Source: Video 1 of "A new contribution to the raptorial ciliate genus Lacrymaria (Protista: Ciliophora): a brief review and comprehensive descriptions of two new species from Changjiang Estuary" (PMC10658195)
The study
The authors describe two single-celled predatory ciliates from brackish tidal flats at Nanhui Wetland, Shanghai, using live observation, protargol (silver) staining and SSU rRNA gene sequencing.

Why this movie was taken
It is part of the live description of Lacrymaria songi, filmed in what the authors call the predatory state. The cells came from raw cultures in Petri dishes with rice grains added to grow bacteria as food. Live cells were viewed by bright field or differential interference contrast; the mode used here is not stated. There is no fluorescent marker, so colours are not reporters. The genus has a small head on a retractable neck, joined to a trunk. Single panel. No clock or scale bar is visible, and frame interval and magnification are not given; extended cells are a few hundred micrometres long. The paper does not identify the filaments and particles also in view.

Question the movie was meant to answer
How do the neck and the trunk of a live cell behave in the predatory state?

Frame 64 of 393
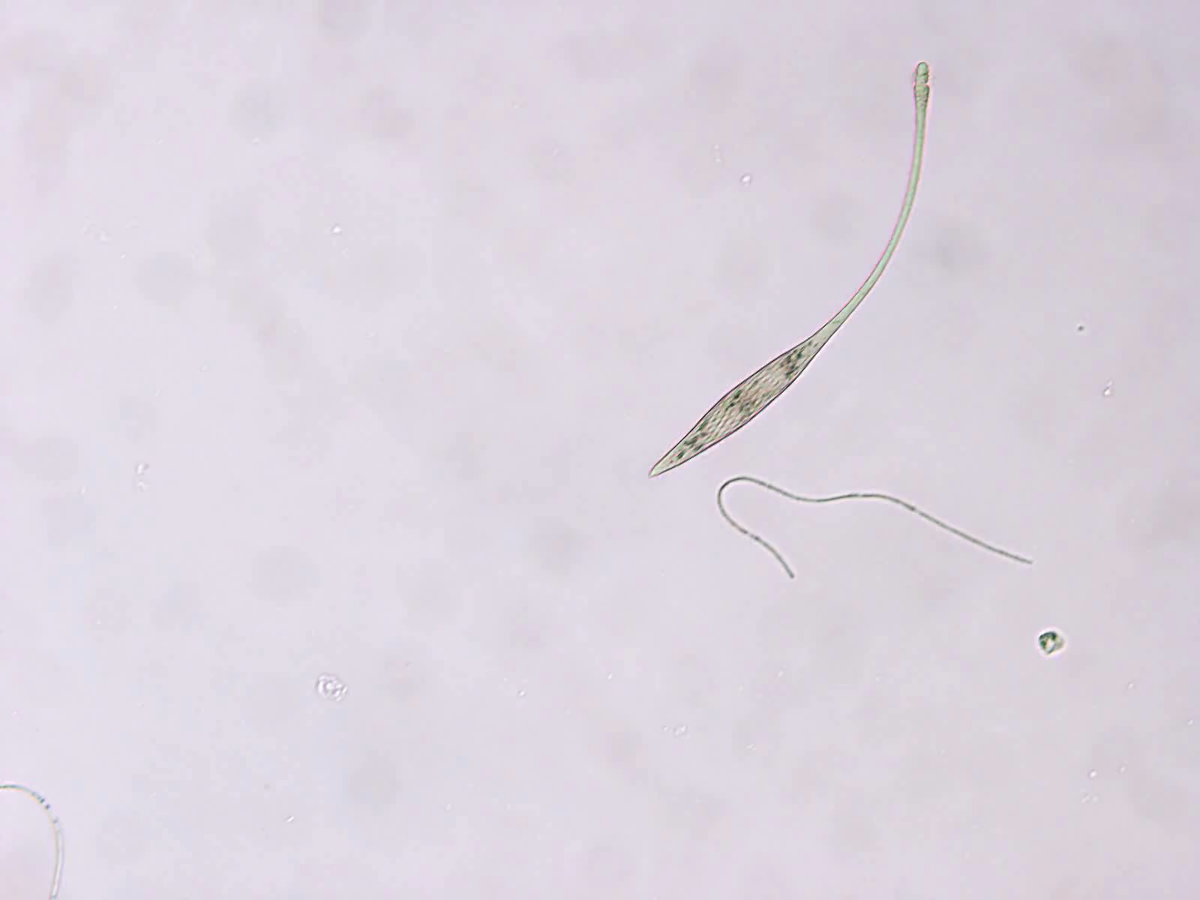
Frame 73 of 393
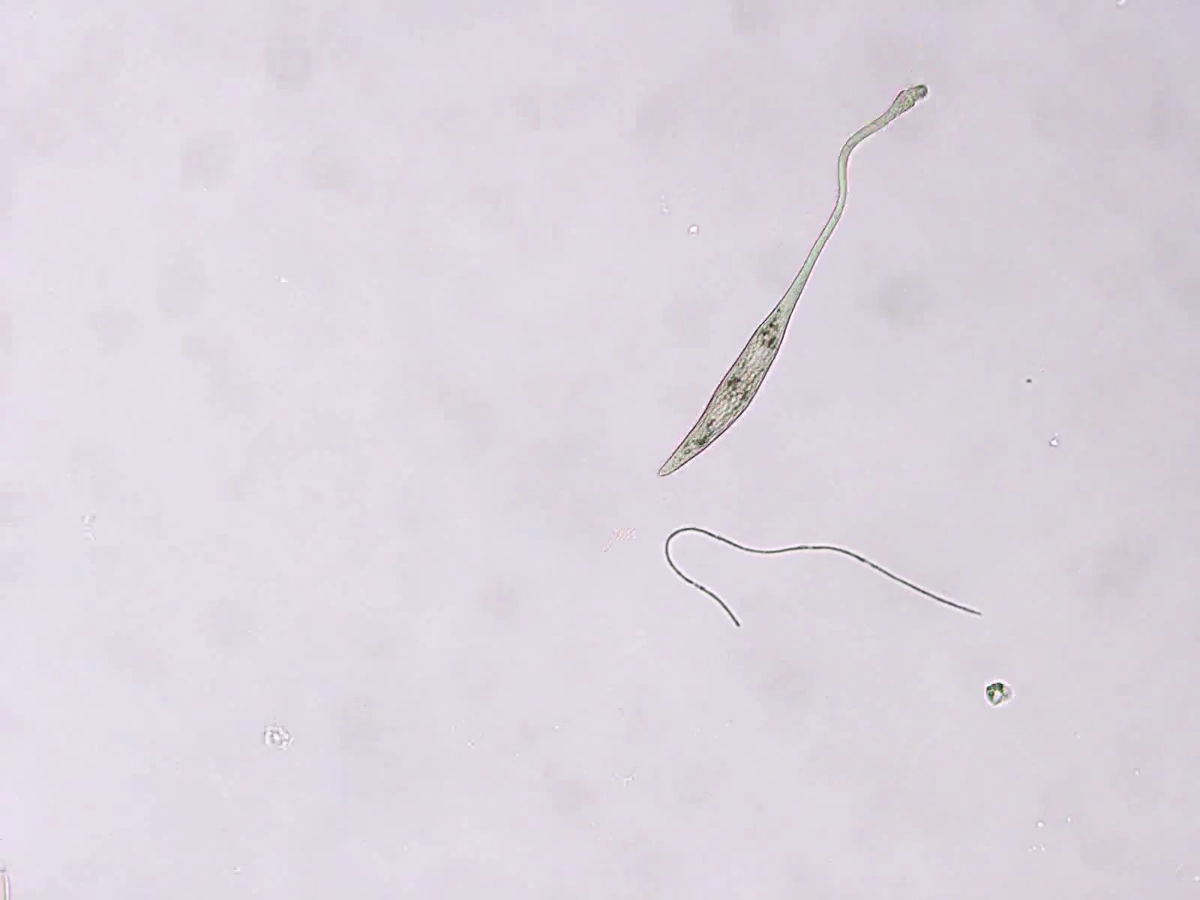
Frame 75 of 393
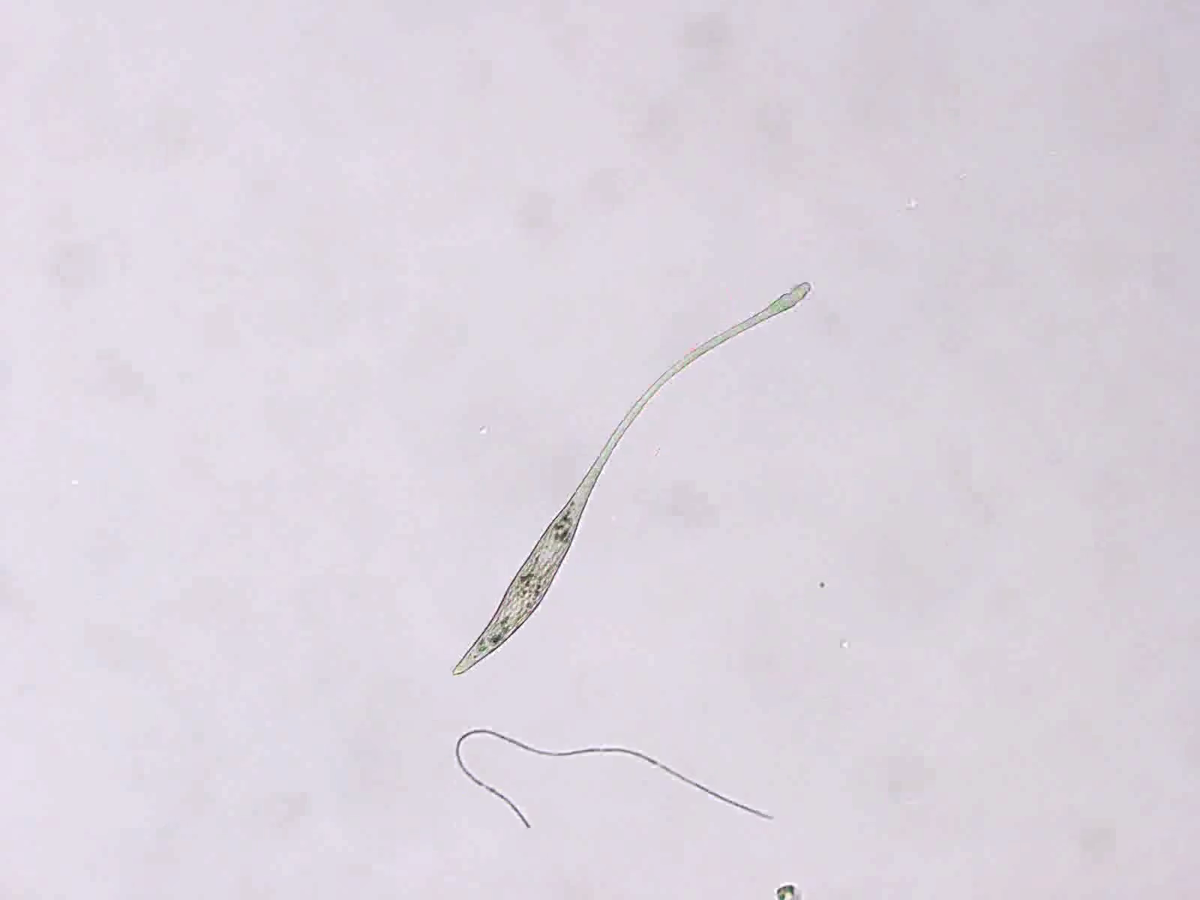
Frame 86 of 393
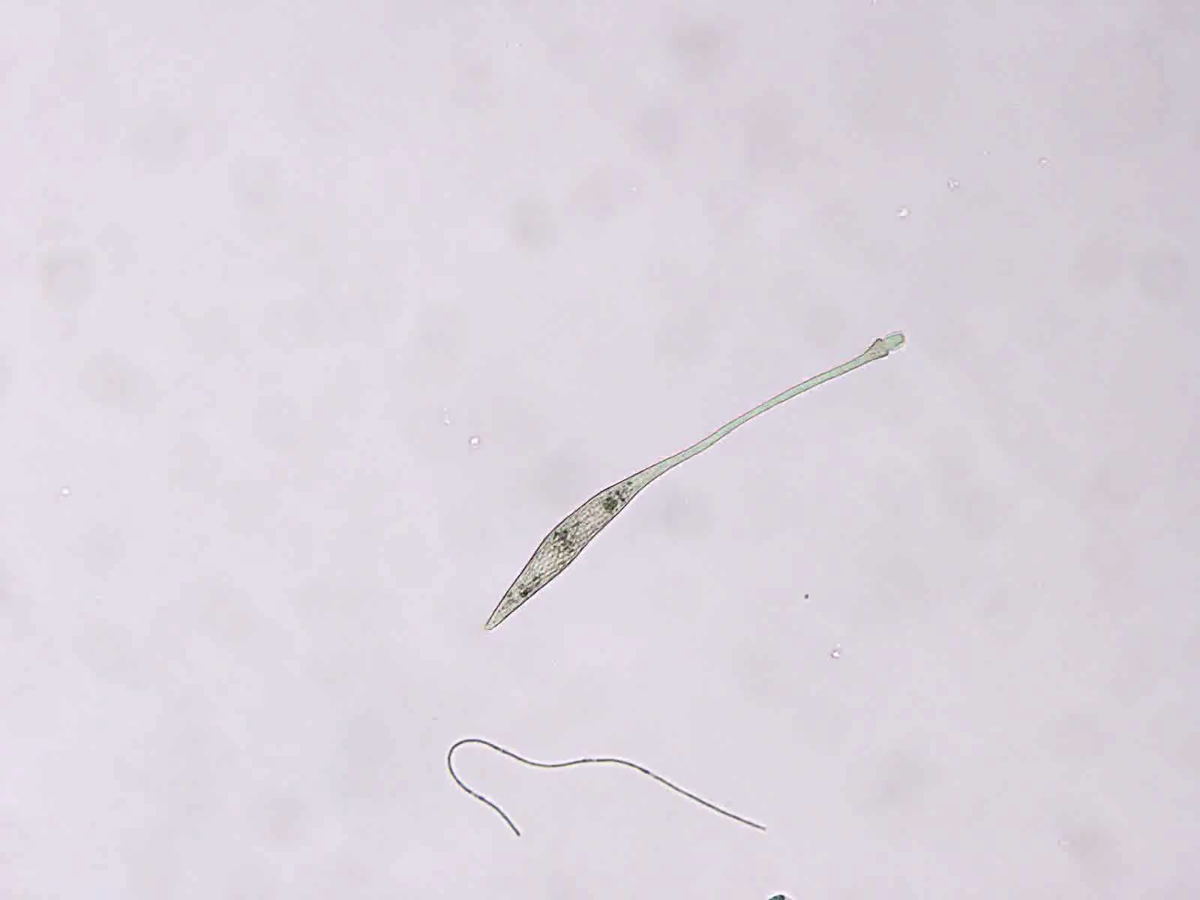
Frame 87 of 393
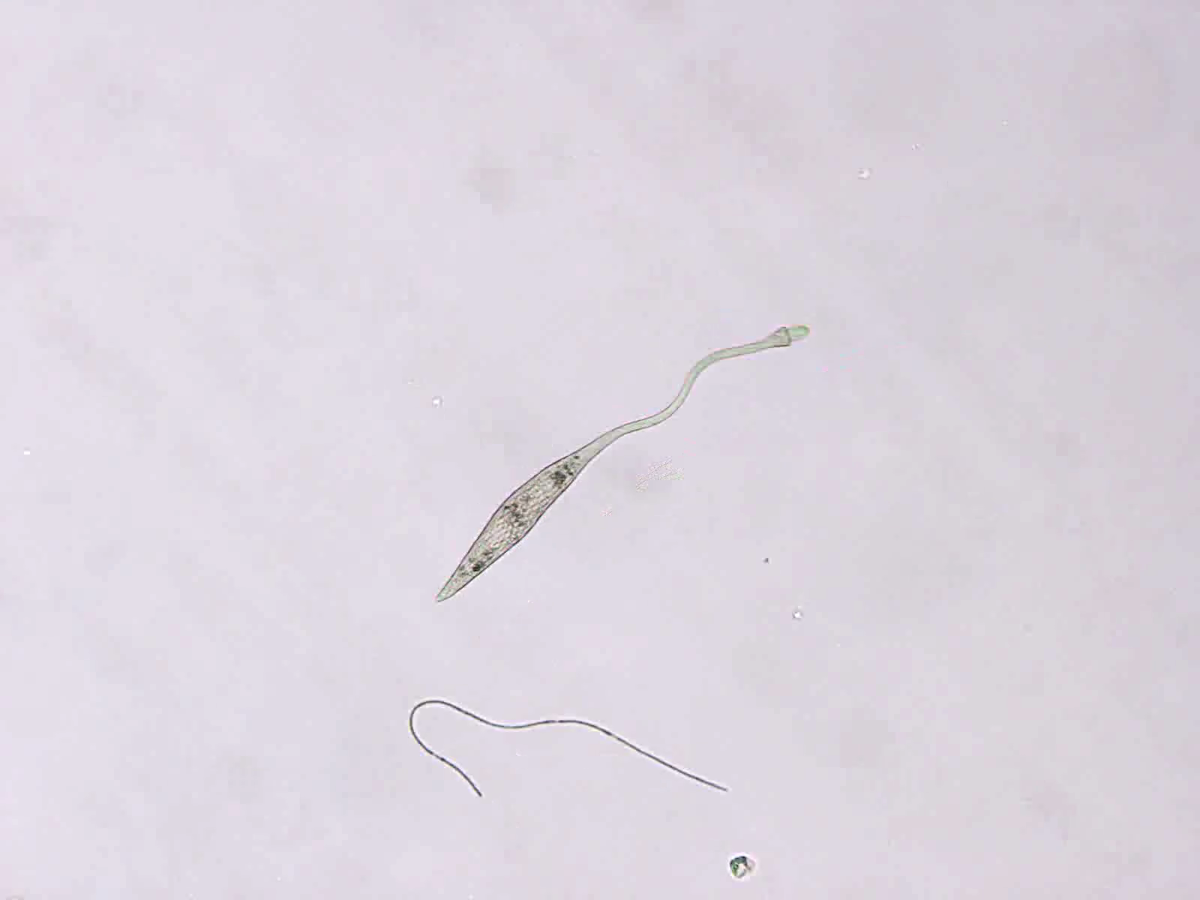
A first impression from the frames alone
The neck buckles while withdrawing, which suggests the head is pushed back rather than only pulled. Seen: from 86 to 87 a nearly straight neck becomes an S. Head retreat is larger than the loss of neck contour length (about a fifth against a tenth in my notes), and the whole cell slips tailward. Frame 73 shows a similar kink. Physics: a neck shortened only by uniform contraction and dragging a passive head should be in tension and straighten. Inference: the S points to compression from reversed thrust of head cilia, with contraction added. Uneven contraction along one side could also make an S. Ciliary reversal coupled to contraction is known in L. olor; the use of buckling shape to separate the two in this species is the new part.

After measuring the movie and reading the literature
Hunting ciliate's neck kinks as it backs up
In 17 of 20 neck withdrawals in one film the body of this single-celled hunter slid backwards, which simple shortening of the neck should not cause, and the neck usually shortened by about a tenth or more before its strong kink appeared; whether reversed cilia push the neck into the kink was not tested.

Lacrymaria hunts by shooting out a long neck and pulling it back. Does a kink during withdrawal mean that the head is pushed back by its cilia? The decisive tests, beat direction and timing within a frame, cannot be run on this film, so the cause is untested.

The kink is real at frame 87, with a similar one at 73. Two details need correcting. Withdrawal began a frame earlier, with 12% of neck contour lost from 85 to 86. And the slide moved by (-39,-39) pixels at 86-87, which contaminates the slip seen in raw frames. Head retreat above contour loss is partly what any bend gives.

After removing slide motion, the trunk goes backwards by more than 4 px in 17 of 20 withdrawals of this one cell, and the tail tip does so in 16. In 11 of the 15 withdrawals with a still-stage frame, both go back in such a frame. A freely suspended cell that only contracts its neck should have its trunk drawn forwards, some 12-19 px in a rough estimate. A rearward external force is the natural inference, most plausibly reversed cilia. A wider collar behind the head during retreat is compatible but not specific.

Three withdrawals show no slip, among them the named kink at 73 and another at 158-159. A kink therefore does not need a measurable backward slide. Slip was present in only 8 of 16 first shortening frames.

On order, the neck had lost 7-28% of its contour by the last near-straight frame in 17 of 17 usable bends, but its curvature was already about twice that of steady necks. Large kinks follow shortening; slight bending starts with it, at this frame rate. The first reader's refuter is neither met nor excluded. A strong kink in an unshortened neck was not seen. Uneven contraction remains a live rival, and many first bends are C-shaped.

In Video 2, one cell of the second species, the trunk steps back in 6 of 7 withdrawals, but the link to shortening is weaker (rho 0.32).

The source paper reports rapid retraction and a trunk moving 'in a small range', and shows bent necks, including an S-curved one in Figure 5D, without mechanics. Coyle and colleagues (2019) on L. olor could not be opened; from memory it covers this mechanism. I judge this a new case of a known kind: rearward thrust during most withdrawals is supported by inference, and buckling by head thrust is plausible and unproven.

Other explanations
1. Uneven (one-sided or helical) contraction makes the kink: about 0.35. For: slight curvature rises with shortening; kinks occur without slip (73, 157-159); many first bends are C-shaped (minor/major curvature 0.06-0.86 over 18 events). Against: does not explain slip in 17/20. Side-specific strain untested.
2. Thrust from somatic cilia of trunk or neck rather than the head: about 0.35 as main source of the slip. For: somatic rows cover neck and trunk. Against as a cause of kinking: a pull from the trunk alone would straighten the neck. Untested.
3. Stage movement makes the slip: rejected as the full cause. Real at 86-87, but trunk and tail both go back in a stage-still frame in 11 of 15 withdrawals.
4. Pure contraction with a passive head: about 0.07 for the 17 slipping withdrawals; wrong sign. For the 3 without slip it is not firmly excluded.
5. Tilt out of plane: unlikely for the kink (edges sharp), but it could hide small early bends or mimic some contour loss; untested.

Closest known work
Nearest paper opened: the source, PMC10658195. Same cells, rapid retraction and bent-neck stills; new here are the measured slip and its order with shortening and kinking.
PMC11077807 (opened in part): genomics of raptorial ciliates; same genus, no neck mechanics in the passages read.
Not opened, seen only as citations in PMC11077807: Coyle, Flaum, Li, Krishnamurthy and Prakash 2019, Curr Biol, 'Coupled active systems encode an emergent hunting behavior in the unicellular predator Lacrymaria olor', and Yanase et al. 2018, 'The neck deformation of Lacrymaria olor depending upon cell states'. From memory, a lead and not a test: the first couples ciliary activity and contraction, with compression buckling the neck. If so the mechanism is known in L. olor, and only two further species and the trunk-slip readout remain as new.

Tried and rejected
First registration run returned nothing, redone. Frames 1-63 and after 315 left out (frame edge, filament overlap, self-contact). First Video 2 neck tracking failed, replaced. The first event list required a straight neck before contraction, which could hide bend-first cases, so bends were selected alone; hits checked by eye, where two were folded-neck errors and frame 159, earlier called a failure, was real. In a check two reference frames are weak: 159 (mistracked) for 162 and 277 (at the frame edge) for 278; without these, 15/15 remain. The earlier wording that the neck shortens 'while straight' is withdrawn: curvature is already raised. Also withdrawn: a 'fixed order' of contraction, slip, kink. Ten searches; none gave an openable L. olor mechanics paper. Frame rate unknown, so no real speeds.

